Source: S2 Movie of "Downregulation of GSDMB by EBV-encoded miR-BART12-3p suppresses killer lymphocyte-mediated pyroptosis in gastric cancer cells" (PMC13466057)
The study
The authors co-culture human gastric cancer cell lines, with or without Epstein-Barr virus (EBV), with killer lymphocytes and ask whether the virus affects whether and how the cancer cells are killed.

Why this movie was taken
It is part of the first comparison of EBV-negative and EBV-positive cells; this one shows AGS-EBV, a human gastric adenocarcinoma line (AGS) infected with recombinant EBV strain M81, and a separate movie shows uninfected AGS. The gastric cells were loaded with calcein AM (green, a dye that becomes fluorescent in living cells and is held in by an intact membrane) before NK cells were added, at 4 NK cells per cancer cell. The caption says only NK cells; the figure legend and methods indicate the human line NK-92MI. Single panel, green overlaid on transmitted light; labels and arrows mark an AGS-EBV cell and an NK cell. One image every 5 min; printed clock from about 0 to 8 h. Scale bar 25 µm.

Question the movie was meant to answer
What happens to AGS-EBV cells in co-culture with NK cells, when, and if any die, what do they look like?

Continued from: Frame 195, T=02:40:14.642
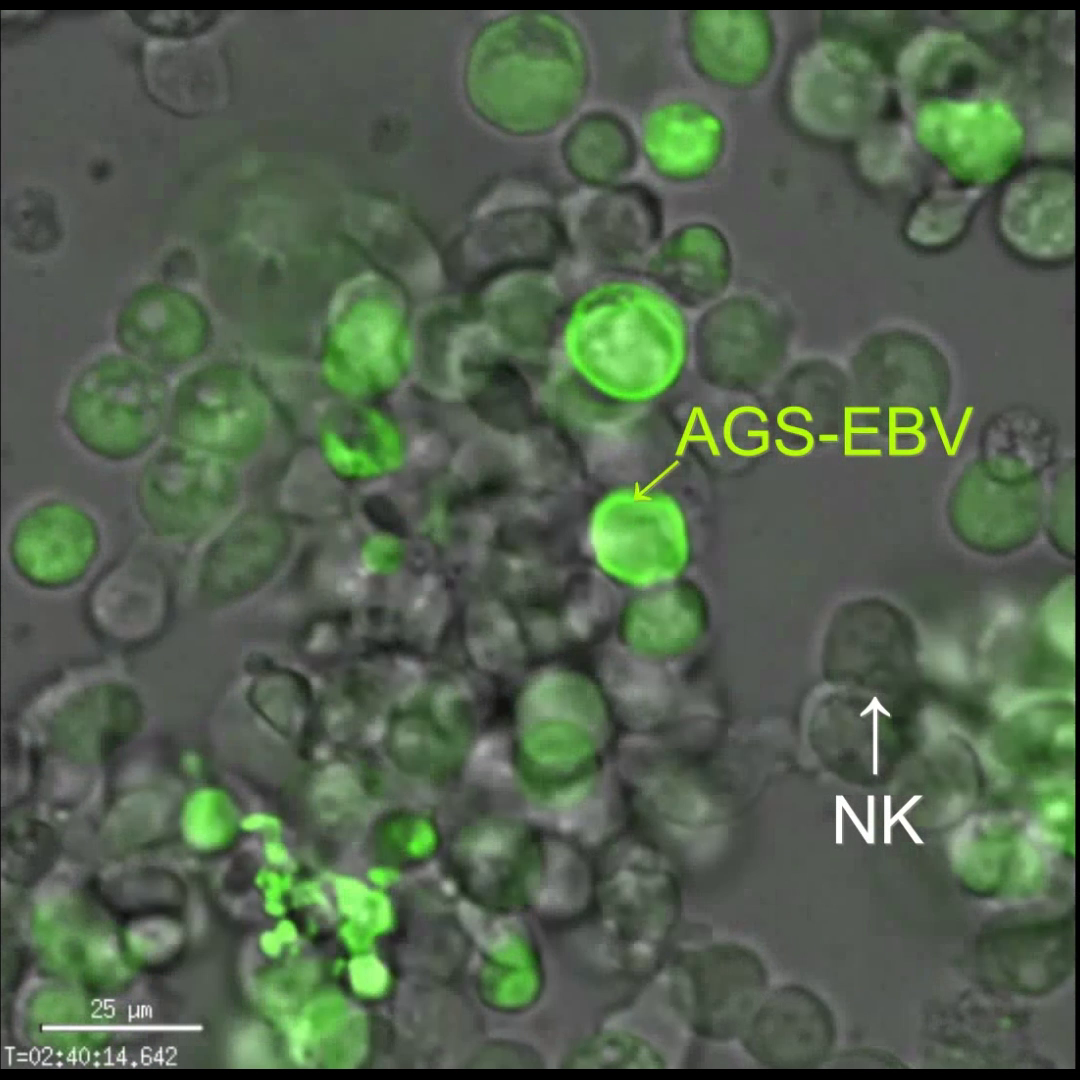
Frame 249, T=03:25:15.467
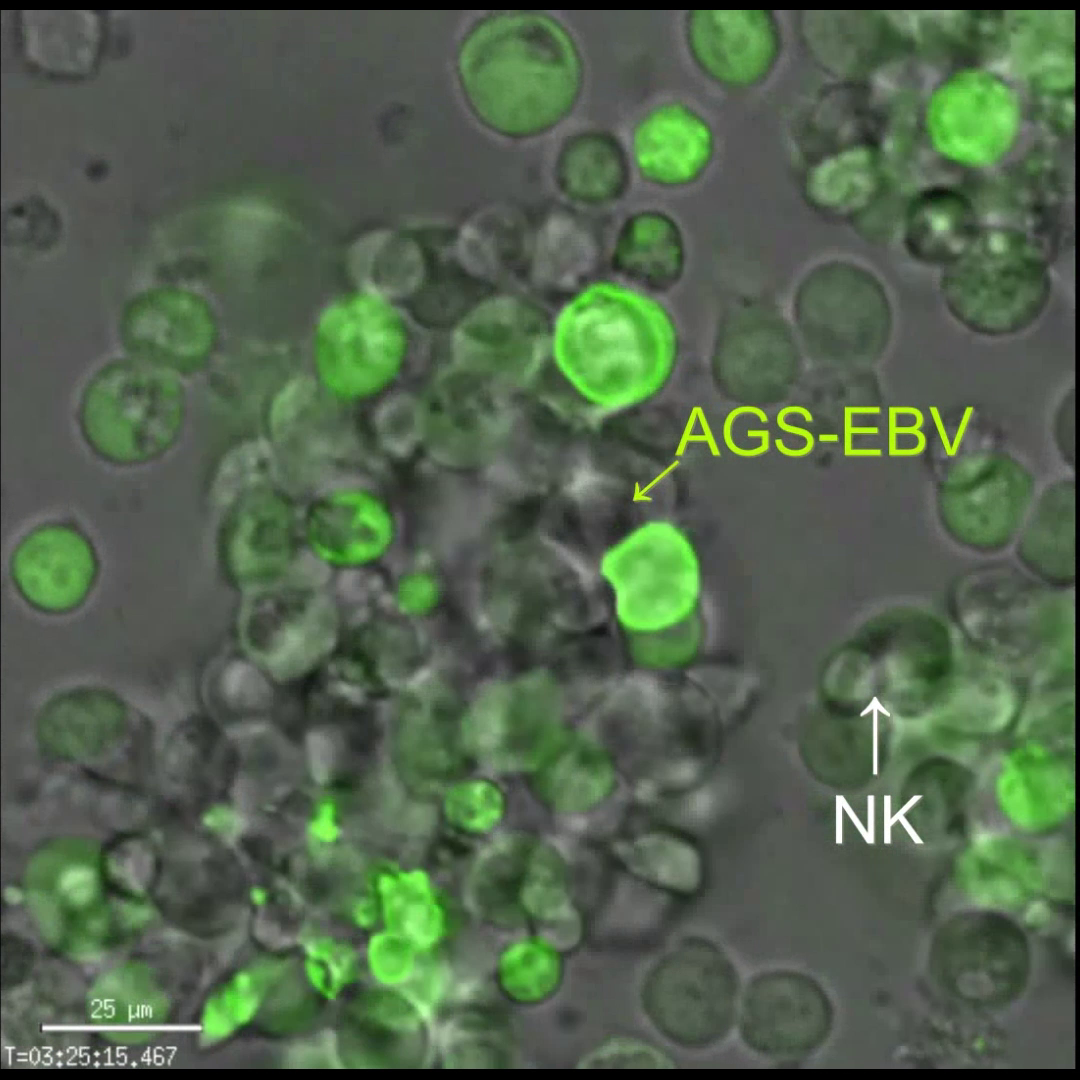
Killing continues, and one target now dies in what looks like a different way. On the cluster's far side from the marked cell, a bright, vacuolated target is whole at 3:10 and ragged by 3:15. By 3:20 a smooth, evenly dye-filled bubble about 13 µm across sits on lumpy remains, with an unlabelled round cell alongside. One large bubble, rather than many small blebs, suggests osmotic ballooning, as in pyroptosis or another lytic death; a neighbour moving into place cannot be excluded.

The marked AGS-EBV cell holds its calcein but stays deformed, drawing out a corner toward the unlabelled cluster by 2:55 and becoming indented there by 3:25. A cell gripping or pushing its cortex would do this, as would early contraction; there is no blebbing yet. The rimmed target above it stays bright and about 18 µm wide. The far target that had lost its outline is round again, so pressure explains that better than early apoptosis. The faint dome of calcein persists.

The second victim's remains complicate my reading. They form a ring around a dye-free interior by 2:55, then shift about 13 µm to become a rounded body. A motile cell probably carries or has engulfed them, although incomplete death with re-rounding is possible. The other dead cells' beads gather into coarser, dye-holding lumps.

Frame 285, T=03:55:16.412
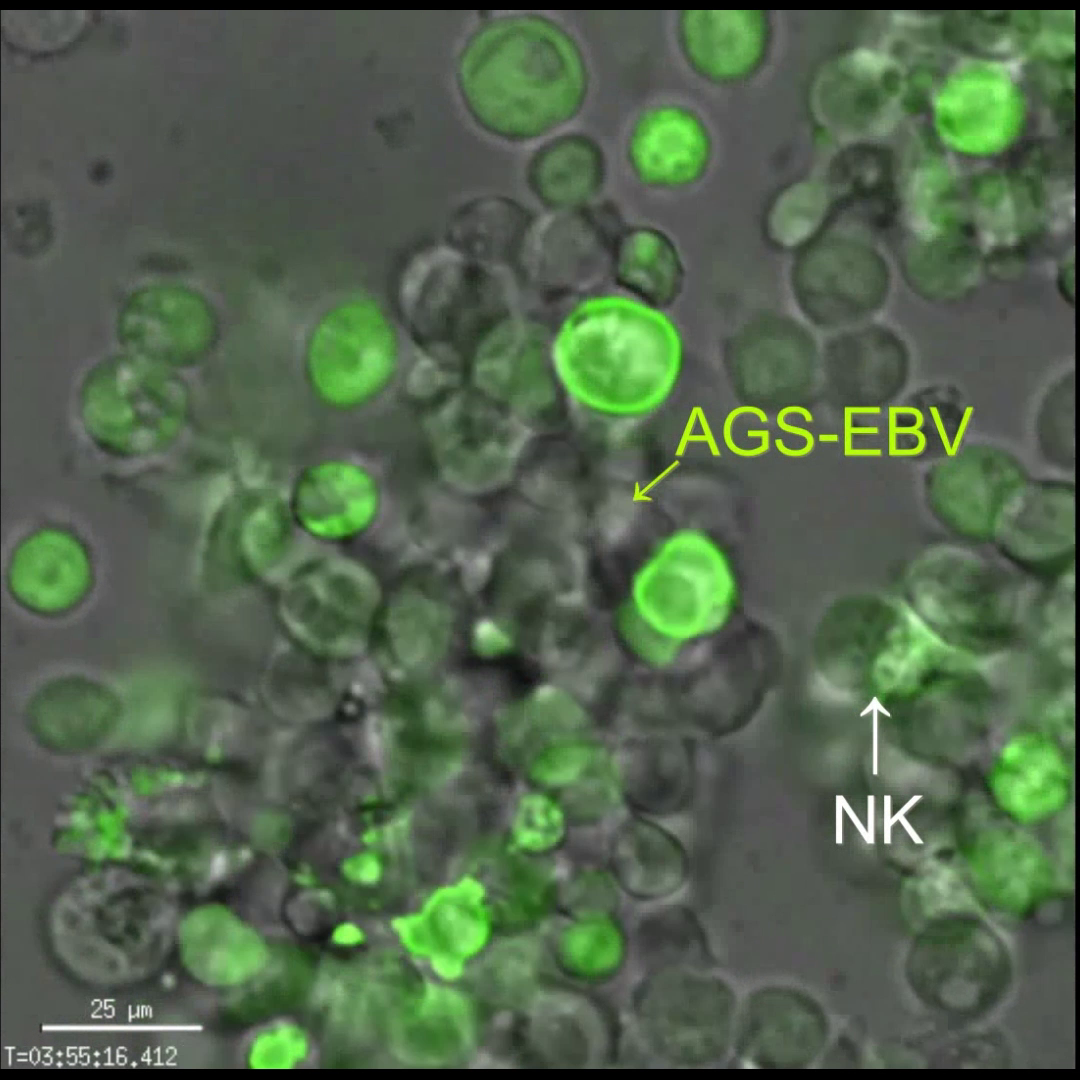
Two death-like sequences advance on the cluster's far side. The smooth bubble swells from about 13 to 17 µm by 3:35, dims slightly by 3:50 and blurs by 3:55. Its even dye, without beads, suits a membrane ballooning as fluid enters; blurring hides whether it bursts, and a separate cell is still possible. By contrast, a calcein-bright cell studded with small blebs, like a raspberry, comes in from the field's edge at 3:35, lies against the bubble by 3:45 and is a ragged mass of specks by 3:55, which is apoptosis-like. Beside it, a granular, nearly dye-free cell about 20 µm wide may be a swollen target that has already leaked.

The marked AGS-EBV cell resists lysis and recovers its shape, which argues against my early-contraction reading: its indentation is largely gone by 3:35. From about 3:45 a rounded, dimmer compartment roughly 9 µm across appears within its outline. This could be a vacuole or an internalised cell, but the dim neighbour protrudes from beneath it, so overlap or indentation by that cell is likely.

The beaded remains near the earlier deaths draw together into a bright shell around a rounded interior, then bristle with knobs, as sealed fragments wrapped around another cell would. The second victim's supposed remains stay smooth and round, so engulfment, or a mistaken identity on my part, fits better than loose debris.

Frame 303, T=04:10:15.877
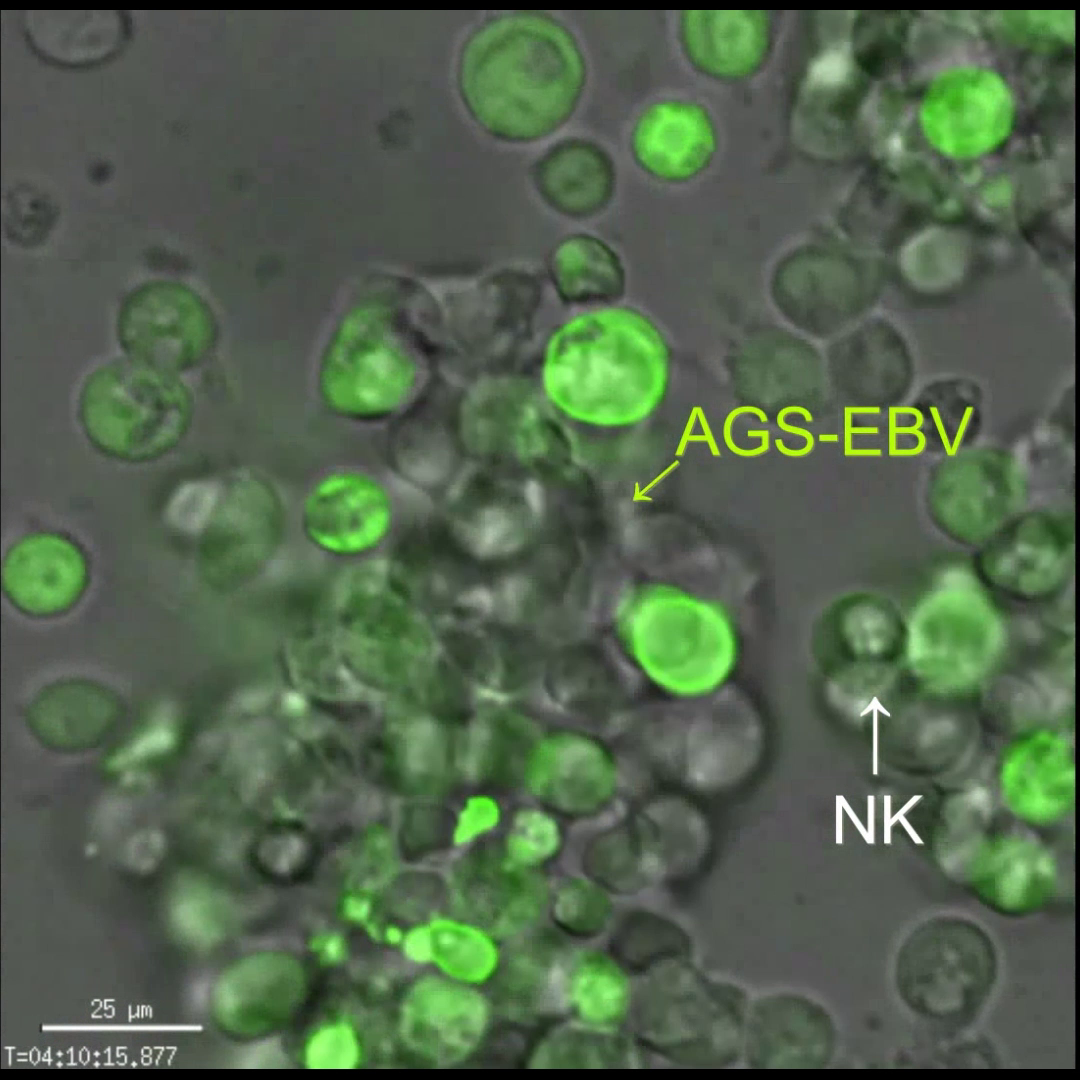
The beaded remains near the earlier deaths continue to divide, while no intact labelled target clearly starts to die. Their knobbed shell becomes a two-lobed body by 4:00, then a smaller, smooth oval trailing a string of calcein-filled beads by 4:05; another bright piece appears nearby. Each piece still holds dye, so membranes are probably pinching off and resealing. Beaded protrusions of this kind can separate apoptotic bodies in other cell types, but crawling neighbours could also draw fragments into a string.

The marked AGS-EBV cell stays bright. Its inner compartment is indistinct at 4:00 while a dim neighbour lies beside it, then returns at 4:10 as that neighbour is largely hidden. Overlap therefore now fits better than a stable vacuole or internalised cell, though neither is excluded.

Across the cluster, an unlabelled cell now abuts a bright target with an indented flank; pressure or attack could explain this. The speckled remains disperse or leave focus by 4:10.

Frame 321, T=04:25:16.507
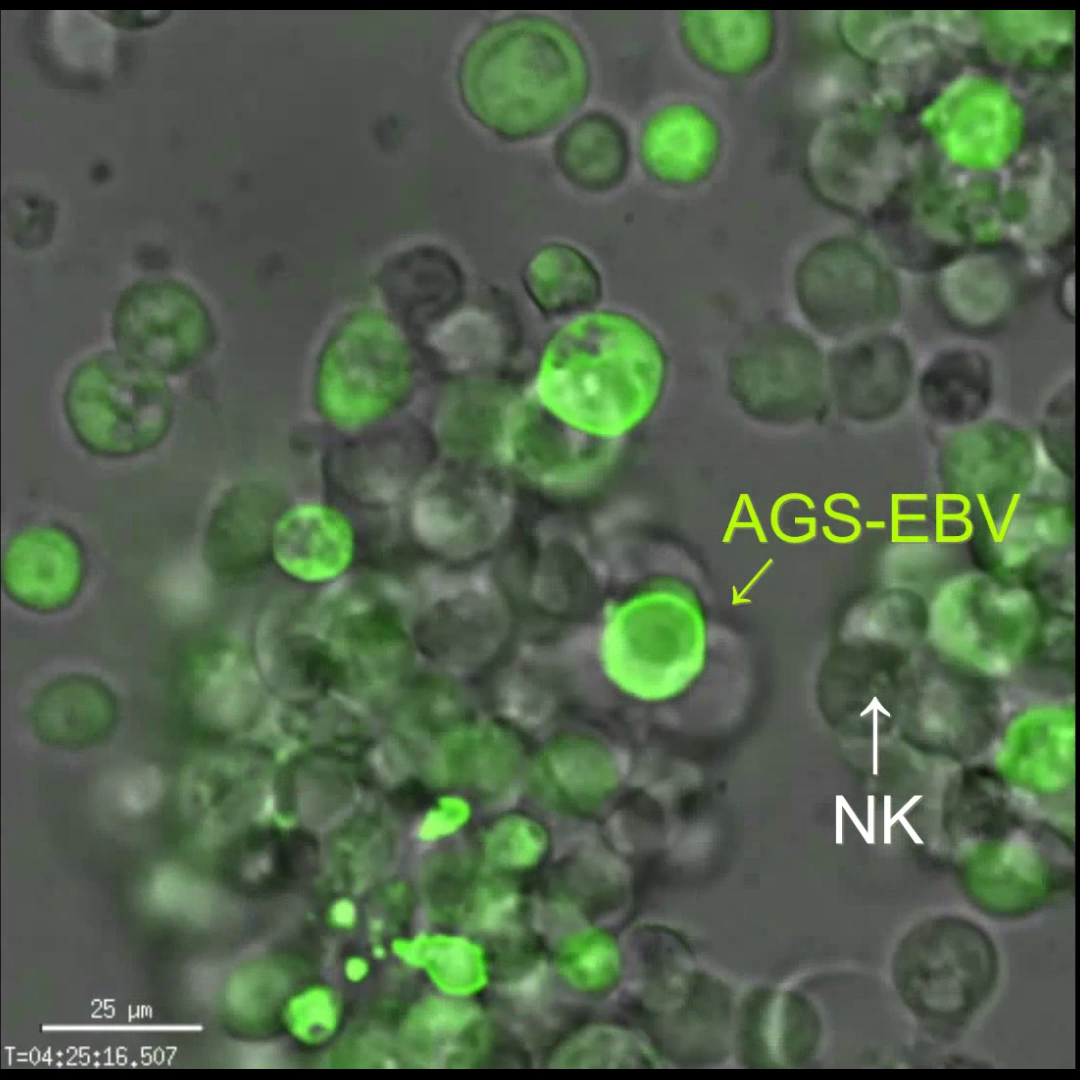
The marked AGS-EBV cell still resists lysis: its rim stays calcein-bright as it turns angular at 4:15, then rounds up by 4:25. A rounded, dimmer region about 11 µm across lies inside a thick calcein crescent and moves with the cell. The dim neighbour is slipping beneath it: a dim cap protrudes past the marked cell's edge, and the cap and the inner region together trace one disc about 12 to 13 µm wide, close to the neighbour's size. That cell probably presses into the target from below and displaces its brighter cytoplasm. A vacuole or internalised cell is not excluded, but now needs a second coincidence.

Above it, a ring of calcein re-emerges beneath the rimmed target. If this is the faded multi-compartment partner, overlap or focus explains its dimming better than leakage.

The apoptotic remains keep fragmenting. The smooth oval becomes knobbed and drawn out, and its beads separate into distinct spheres that still hold dye, consistent with pinching and resealing.

In the far upper cluster, one smooth bright target has small bumps on one flank by 4:25. This could be early blebbing or tugging by neighbours; its dye is retained.

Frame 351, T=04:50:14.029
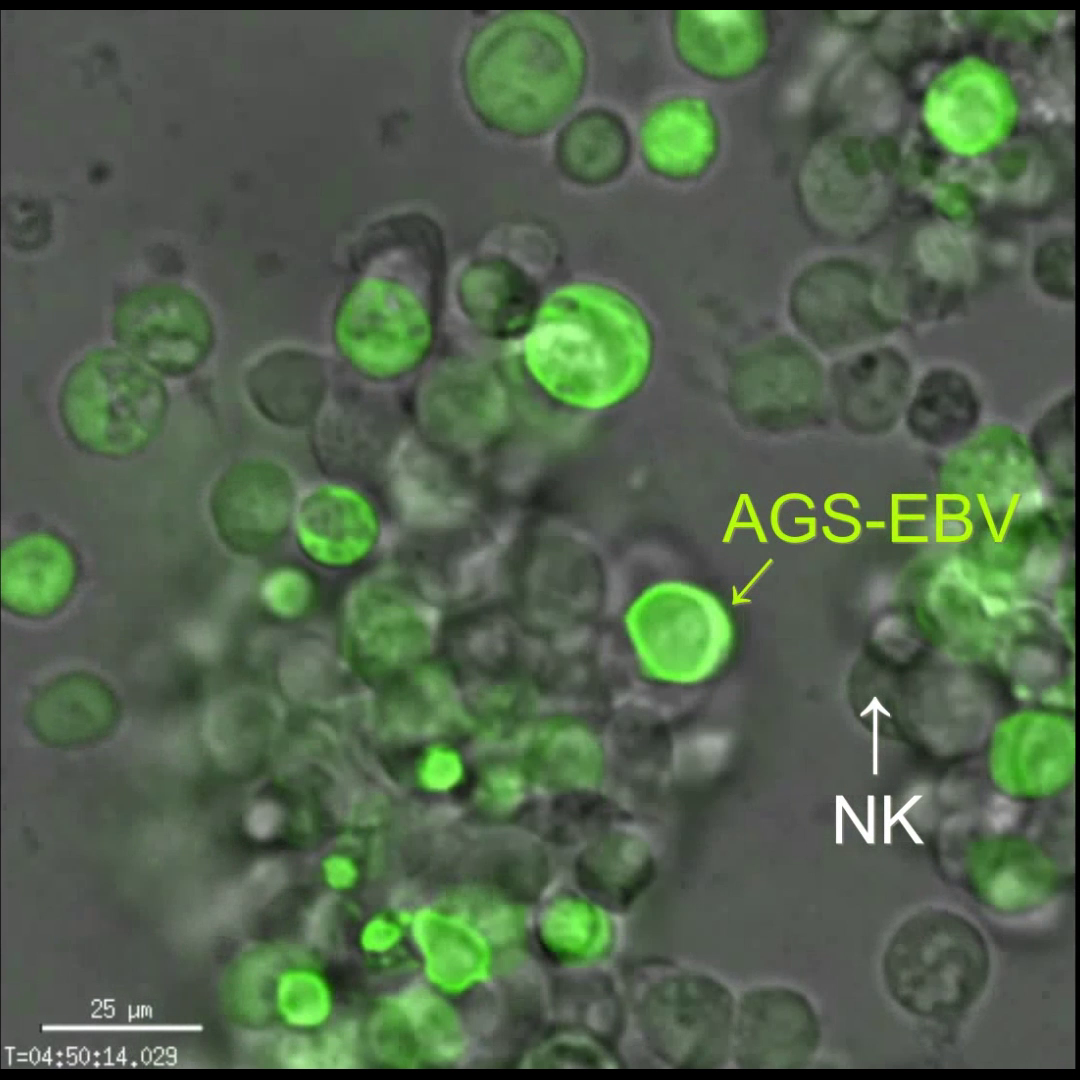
Killing remains slow, with dead targets' sealed fragments outlasting the attack. The marked AGS-EBV cell stretches at 4:30, rounds up by 4:35 and turns angular again by 4:50, but stays calcein-bright, so neighbours probably deform it without breaching its membrane. Its inner region is now broad, central and clearly dye-positive, and the dim neighbour no longer shows outside its outline. That cell probably lies wholly beneath it, although a nucleus, or cytoplasm above or below a vacuole, could contribute.

The far upper target is smooth again, so its bumps were not early blebbing. Another target above the main cluster is squeezed into a wedge by unlabelled cells, then rounds up with one curved against it; close contact alone still does not kill.

The apoptotic remains stop dispersing: separate beads regather beside the main body, and another ragged piece compacts and shifts about 8 µm.

Beyond the marked NK cell, a bright target is drawn to a point at 4:35 and looks ragged and strand-like by 4:50. Early death is possible, but pulling or overlap could produce this.

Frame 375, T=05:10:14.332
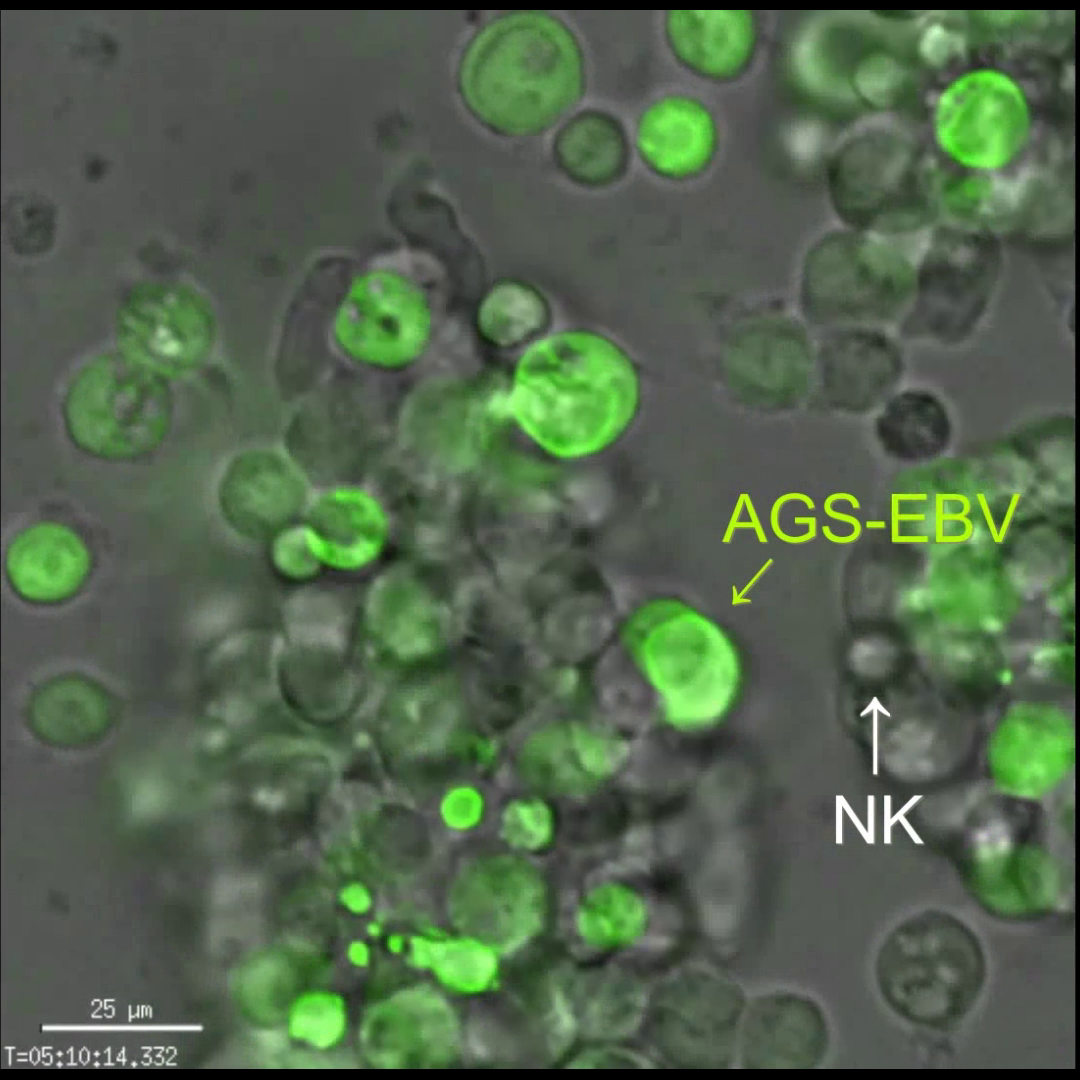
Killing stays slow while the killers remain active: unlabelled, probably NK cells stretch and curl around a bright target at the top of the cluster, which keeps its calcein, so close contact still need not breach the membrane. The marked AGS-EBV cell is deformed again and moves about 6 µm. By 5:00 it is elongated and notched, with a dimmer, dye-positive cap; the cap is less obvious at 5:05 and clear at 5:10, while an unlabelled cell sits in the hollow of its flank. The cap is probably the dim neighbour sliding out from beneath it on the opposite side. A broad bleb or thin cytoplasm would look similar, so early injury is possible, but the cell's dye is not lost.

The apoptotic remains separate again: one lump gives way to several tiny beads by 5:10, each holding dye, while another fragment rounds into a smooth sphere, as surface tension would favour in a sealed body.

Beyond the marked NK cell, the ragged target looks rounder and blurred, so pulling or overlap now explains it better than death.

